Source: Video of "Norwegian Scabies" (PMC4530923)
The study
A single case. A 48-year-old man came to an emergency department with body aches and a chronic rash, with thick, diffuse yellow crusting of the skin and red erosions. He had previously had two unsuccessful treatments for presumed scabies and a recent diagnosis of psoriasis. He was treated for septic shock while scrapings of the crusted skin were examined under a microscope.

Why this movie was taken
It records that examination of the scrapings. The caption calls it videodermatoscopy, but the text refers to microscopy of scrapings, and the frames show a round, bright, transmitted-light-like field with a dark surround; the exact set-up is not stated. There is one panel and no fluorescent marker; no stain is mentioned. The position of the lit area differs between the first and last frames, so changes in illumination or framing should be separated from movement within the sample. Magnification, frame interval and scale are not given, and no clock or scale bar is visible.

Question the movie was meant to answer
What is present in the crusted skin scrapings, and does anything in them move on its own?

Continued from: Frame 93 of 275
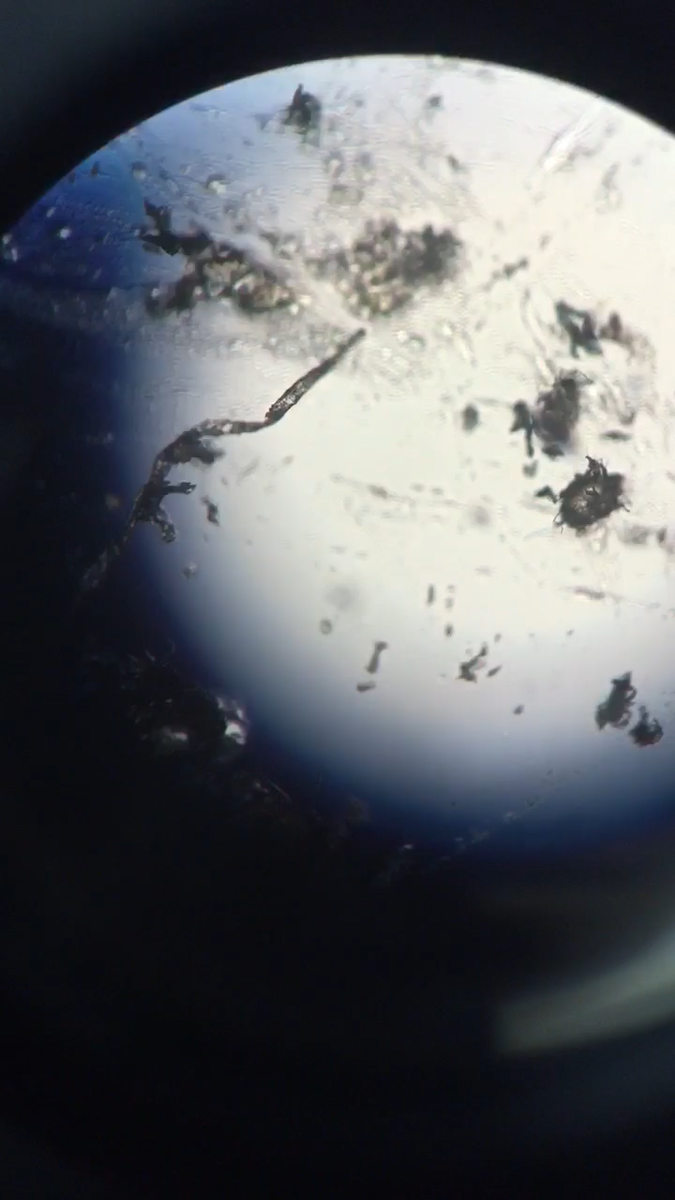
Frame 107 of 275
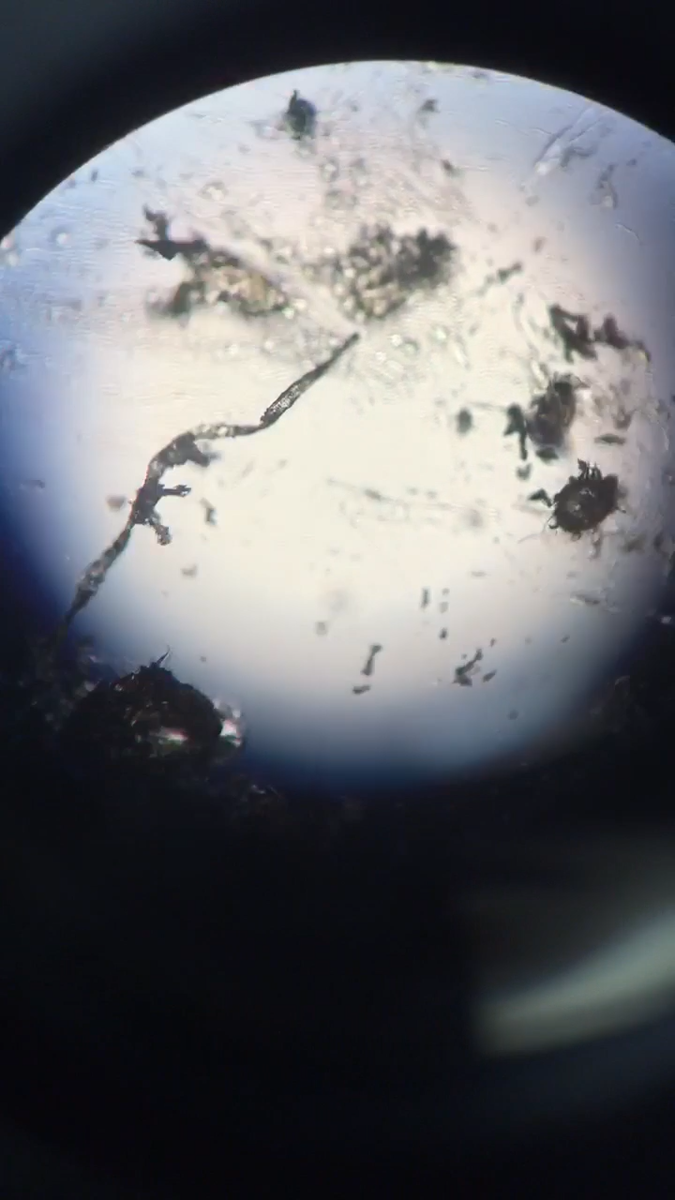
The small mite begins to open its bunched legs. The front and second legs separate, with a pale gap between them, and the dark flake on the second leg is lowered slightly. At the rear, the long bristle that had been looped against the body begins to swing outward. The body, its neighbour, the flakes and the strand stay in register as the light withdraws and returns, so this is limb movement and not drift.

The mite's pale centre turns dark again as the light shifts, so that paleness says little about how thin the body is. The legs are clustered along the flank and at the narrow end, with the long bristle at the other end, an asymmetry that suits stubby front legs and hind legs ending in bristles. The neighbour looks like a compact oval body, modestly favouring a second mite.

The upper large mite re-emerges in place, still domed and bristled. The strand and its ragged side pieces also return unchanged; its mottled, ribbon-like texture fits rolled keratin better than hair.

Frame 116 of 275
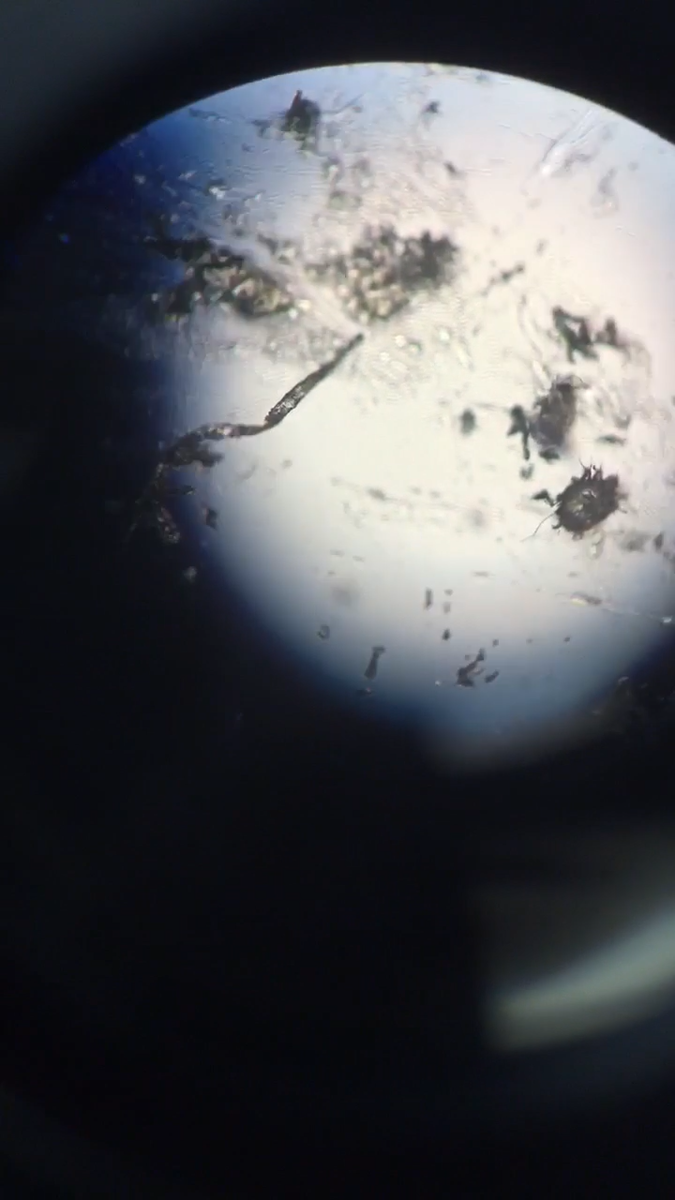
The small mite sweeps its long bristle outward. From its base at the rear the bristle uncurls and swings away from the body, reaching farther out at each step, past the fixed line in the keratin beyond. A hind leg would carry its terminal bristle this way; in *Sarcoptes*, hind legs other than the male's fourth pair end in such bristles (PMC10909795). On the flank facing the neighbour, the two legs stay parted and upright, their fine bristles rearranged. The body, neighbour and flakes do not shift, and fluid flow strong enough to swing the bristle might be expected to stir loose material as well.

The oblique light shows the mite's paler, mottled interior inside a dark rim with short projections around it. The neighbour shows fine bristles along one edge of a compact body, modestly strengthening the case for a second mite, though none of them moves.

The upper large mite simply darkens in place as the light withdraws. The strand and its side pieces also fade without bending, as expected of inert keratin.

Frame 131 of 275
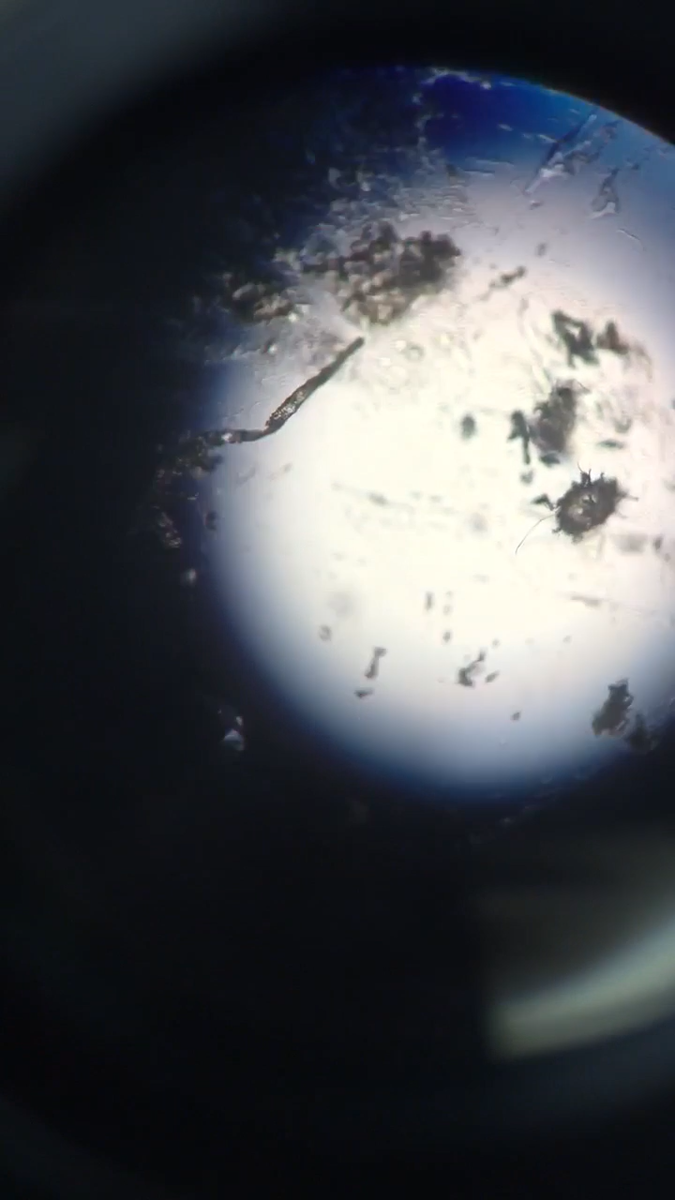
The small mite carries its outward stroke to completion. Its long bristle reaches progressively farther from the body, well past the fixed line in the keratin, while its base, the neighbouring body and the flakes hold their places. A change of focus softens the flakes and may sharpen the bristle, but the bristle's whole course has rotated, which focus cannot do. At the same time the two upright legs on the flank sink and spread apart, and a stalked leg extends from the narrow end.

Legs on different parts of the body thus move in the same stretch, as in a stepping cycle. In burrowing *Sarcoptes*, the two front pairs work in a tortoise-like, swimming stroke (PMC10909795), and this mite may be making the same effort without purchase. It does not advance, so it is probably held by crust or unable to grip the mount.

The dark, ragged pieces at the margin beyond the mite are uncovered by the returning light rather than arriving, and could be crust or another mite.

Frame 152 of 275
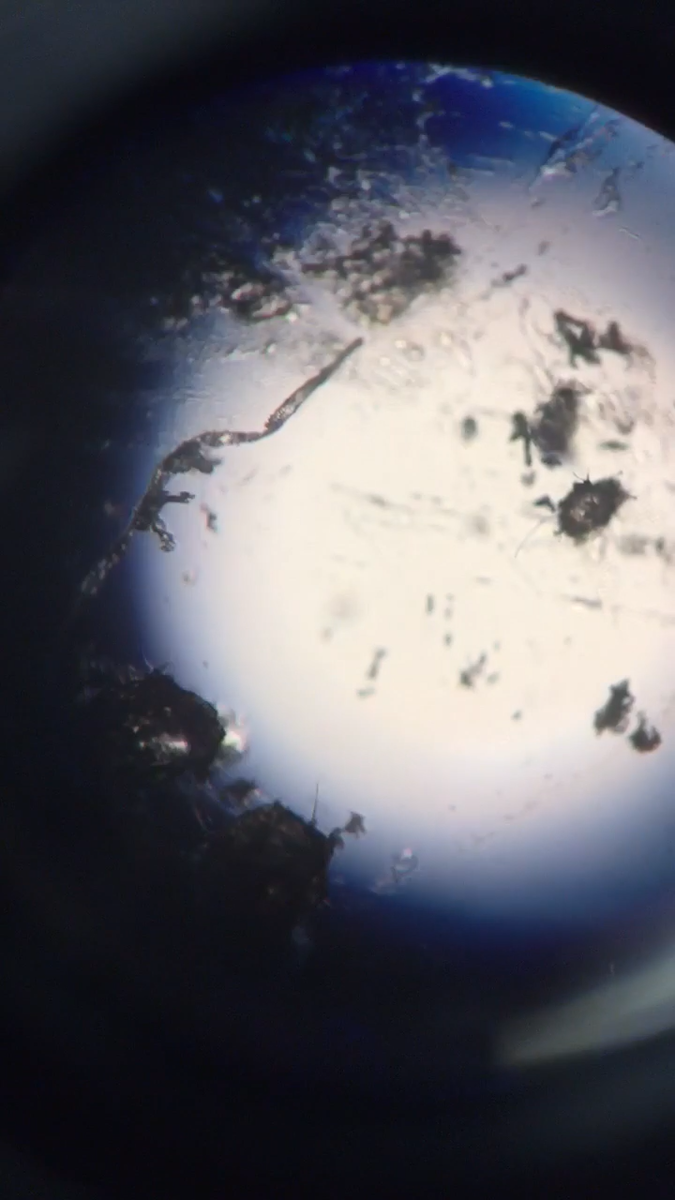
The small mite reaches forward with its front leg. A leg on the flank facing the neighbour, upright before, now lies stretched toward the narrow end with its stalked tip beyond the body, while the leg behind it folds down until little more than its curved bristles shows. The long rear bristle holds its outermost position and then fades as the focus shifts; it is not being stroked here. The front legs are therefore moving while the hind limb rests, which flow through the mount would not readily produce. The body, neighbour and flakes stay where they were.

This forward reach resembles the posture at the start of the film, so the leg has probably gone back and returned.

The two large bodies re-emerge where they lay before. The lower one still carries its upright bristle and the small hooked projection beside it, with no evident bending as the light reaches them. Lasting attachment of these parts favours mite anatomy over loose debris, though keratin with an embedded hair is not excluded. Whether these two are alive cannot be told.

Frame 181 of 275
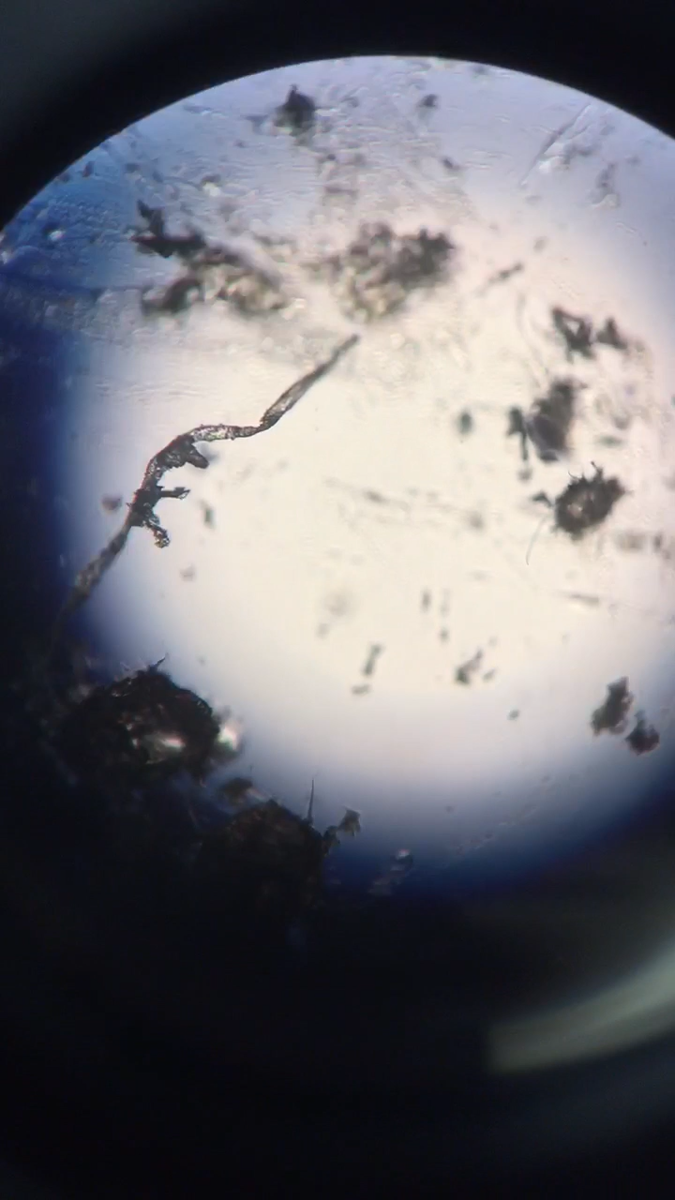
The small mite makes another clear leg stroke. Its front leg, stretched toward the narrow end, swings up and then backward until its knobbed tip leans toward the rear, travelling well over a tenth of the body length. The long rear bristle swings as well, from pointing out toward the strand to hanging more steeply. The body, the neighbour and the flakes share only a slight common drift, and the tip can be followed from frame to frame, so this is the mite's own movement. Since the same flank made a backward stroke at the start of the film, the strokes repeat. The mite still gains no ground.

The large bodies stay still, with the lower one's upright bristle and hooked projection unchanged. Beside the granular heaps, a forked, angular piece darkens and reappears in place as the light withdraws and returns; with no rounded body, it is probably torn crust. The finely ridged sheet beyond it fits layered stratum corneum, the material *Sarcoptes* generally tunnels through.

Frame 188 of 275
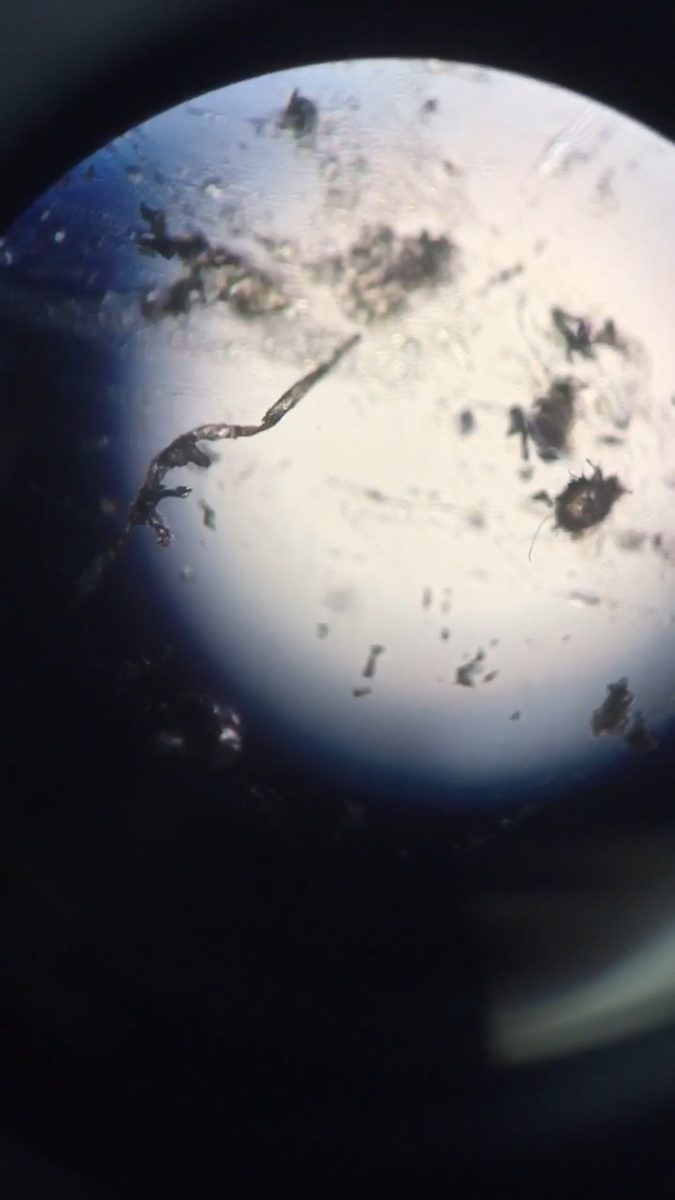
The small mite continues the same backward stroke, more slowly. The knobbed tip of its front leg leans a little farther toward the rear, while the leg's base, the body and the flakes stay in register. The long rear bristle ends in almost the same place as before and stands out as a smooth, continuous curve, so its steeper course is real and that limb is now resting. Short, uneven shifts of one limb while another pauses are what a living but slow or stuck mite would show.

The mottled, paler interior shows again inside the spiky rim, which supports a body that passes some light. The neighbour shows no movement to match. The two large bodies darken where they lie, without crawling away.

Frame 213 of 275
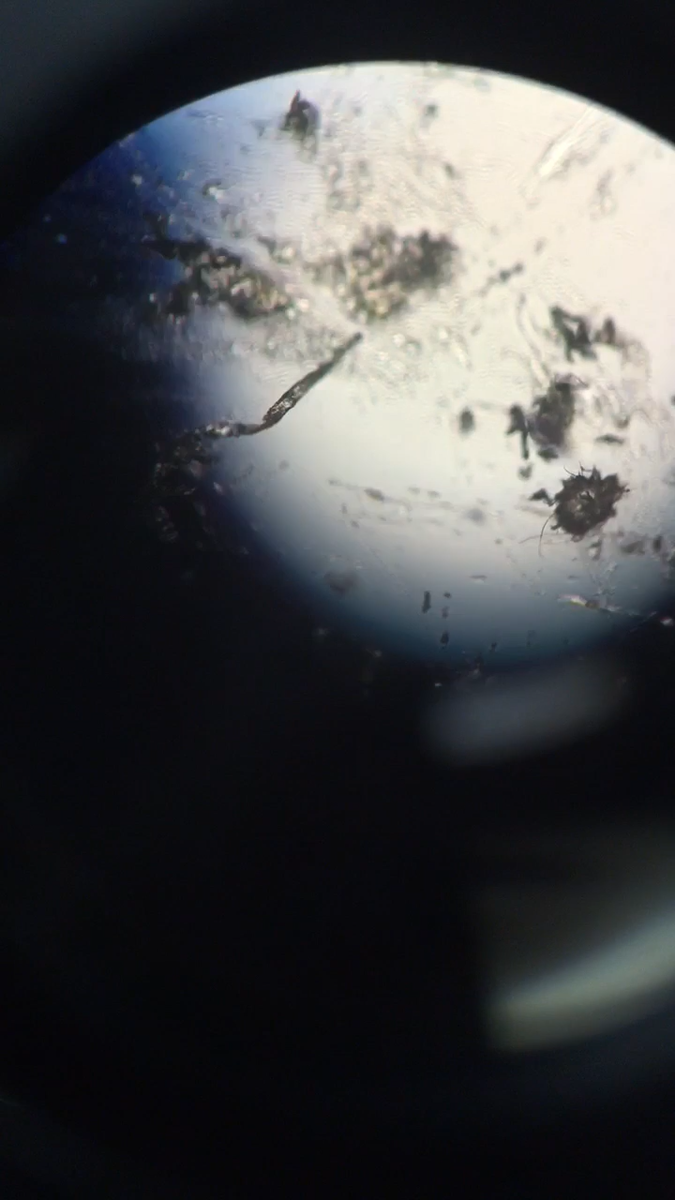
The small mite bends its front leg right over toward the rear: the leg stands up from the flank and its knobbed tip folds down on the trailing side. The long rear bristle swings on too, from reaching outward to hanging steeply, its tip closer to the body. Bristle and fixed line can now be seen together, crossing, so the bristle's rotation is plain against a reference that does not move. The body, its neighbour, the flakes and the strand hold their places. A hind leg drawing in would carry its bristle this way, as the trailing half of a stroke by a mite that cannot walk.

The legs and front stalks stand out more sharply as focus returns, and the pale centre turns dark as the light shifts; these are optical changes added to the movement. The strand and granular heaps show no bending or dispersal as the light widens and withdraws, consistent with inert keratin.

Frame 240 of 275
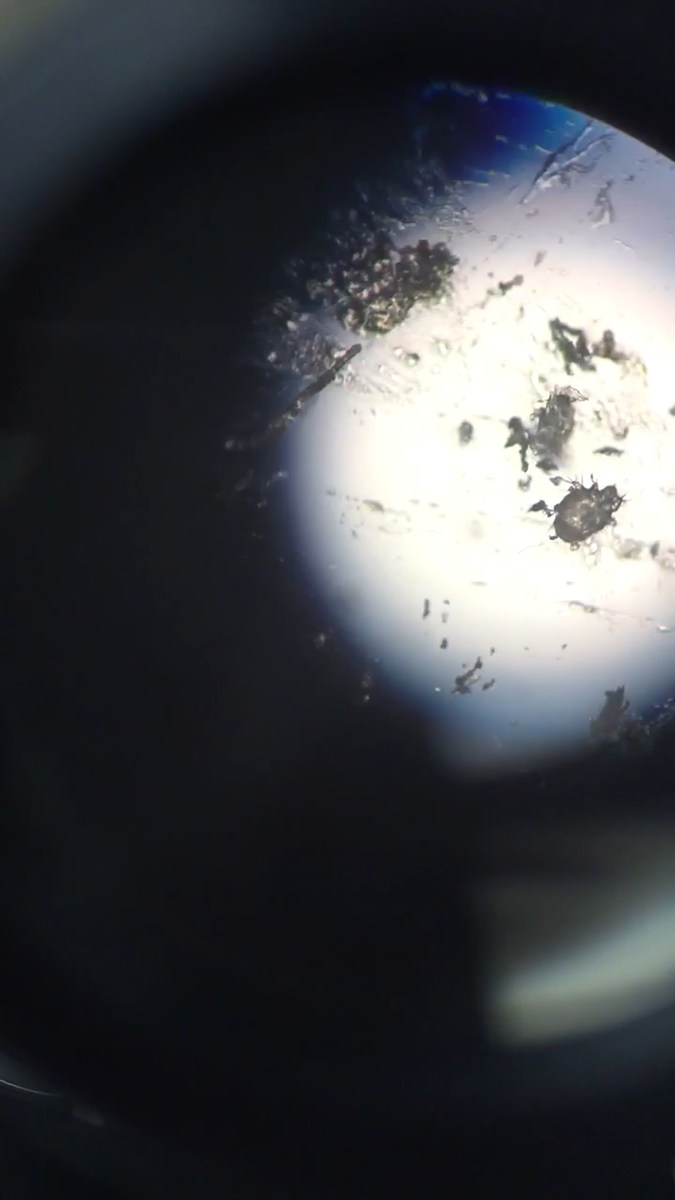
The small mite works several limbs in turn. The second leg unfolds away from the front leg, bringing its dark flake back into view and pushing it out toward the rear. The front leg then straightens from its folded posture to stand upright. At the other end, the long bristle draws in against the body, until only a faint curve beside the rear remains before the glare comes; the fixed line beyond it stays. The body, neighbour and flakes move together by only a slight drift, so the mite's strokes again repeat earlier ones: bristle drawn in, flake-bearing leg outstretched.

Brighter light also gives the clearest view of the body plan so far. The mottled, oval body has short, jointed legs along one flank and at the narrow end, where a pair of pointed processes now spreads, much like the stubby front legs of *Sarcoptes*. The neighbour, also lit through, looks like a paler oval body with fine bristles at one end, which strengthens the case for a second mite, though it stays still. The granular heap resolves into tightly packed, rounded lumps without dispersing, compatible with keratin or mite faeces.

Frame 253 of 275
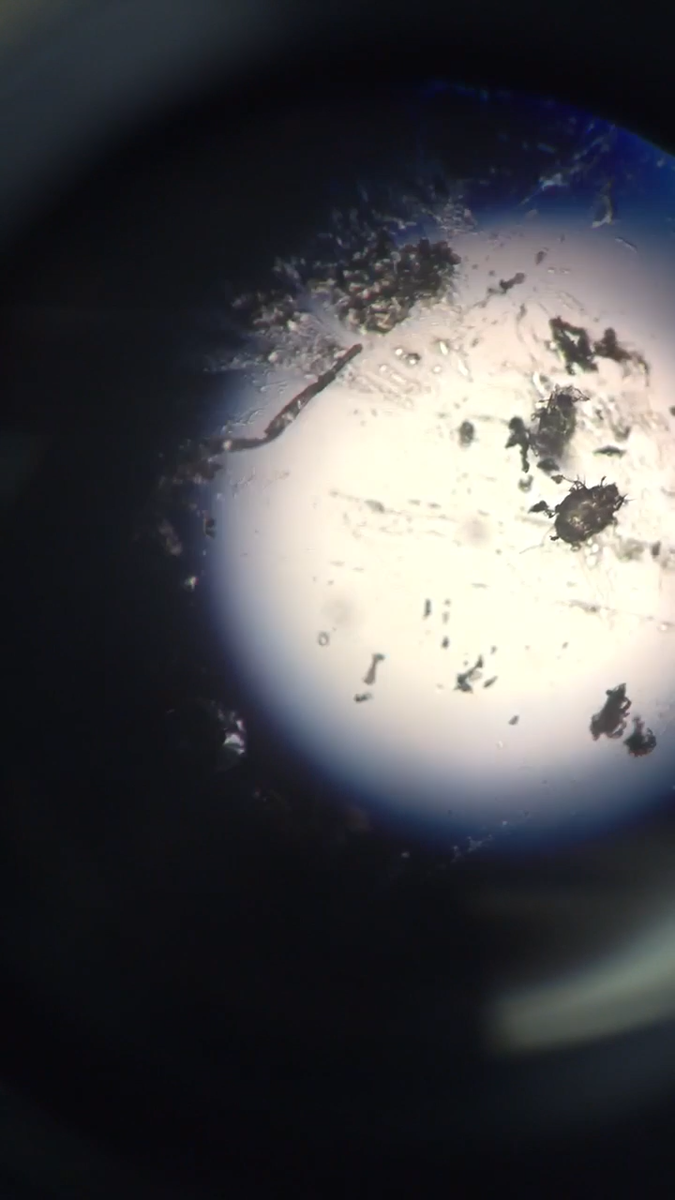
The small mite begins another forward reach. Its front leg, upright before, tilts toward the narrow end, its knobbed tip moving by about an eighth of the body length, and the second leg lifts its dark flake slightly. The body, neighbour and keratin flakes stay in register and are sharply focused throughout, which makes this one of the cleaner views of leg movement. The rear bristle stays drawn in close to the body and is faint; the thin line that points toward the strand is the fixed one and not the bristle.

The widening light uncovers material already lying there. The two ragged pieces at the far margin separate into an elongated, pointed one and a compact one; without a clear leg pattern, they could be torn crust or mite fragments. A small, clear-rimmed ring is only about a fifth of the small mite's length. *Sarcoptes* eggs are 0.10 to 0.15 mm long (PMC10909795), large relative to the mites, so a bubble or droplet is more likely. The strand reappears unbent, as expected of inert material.

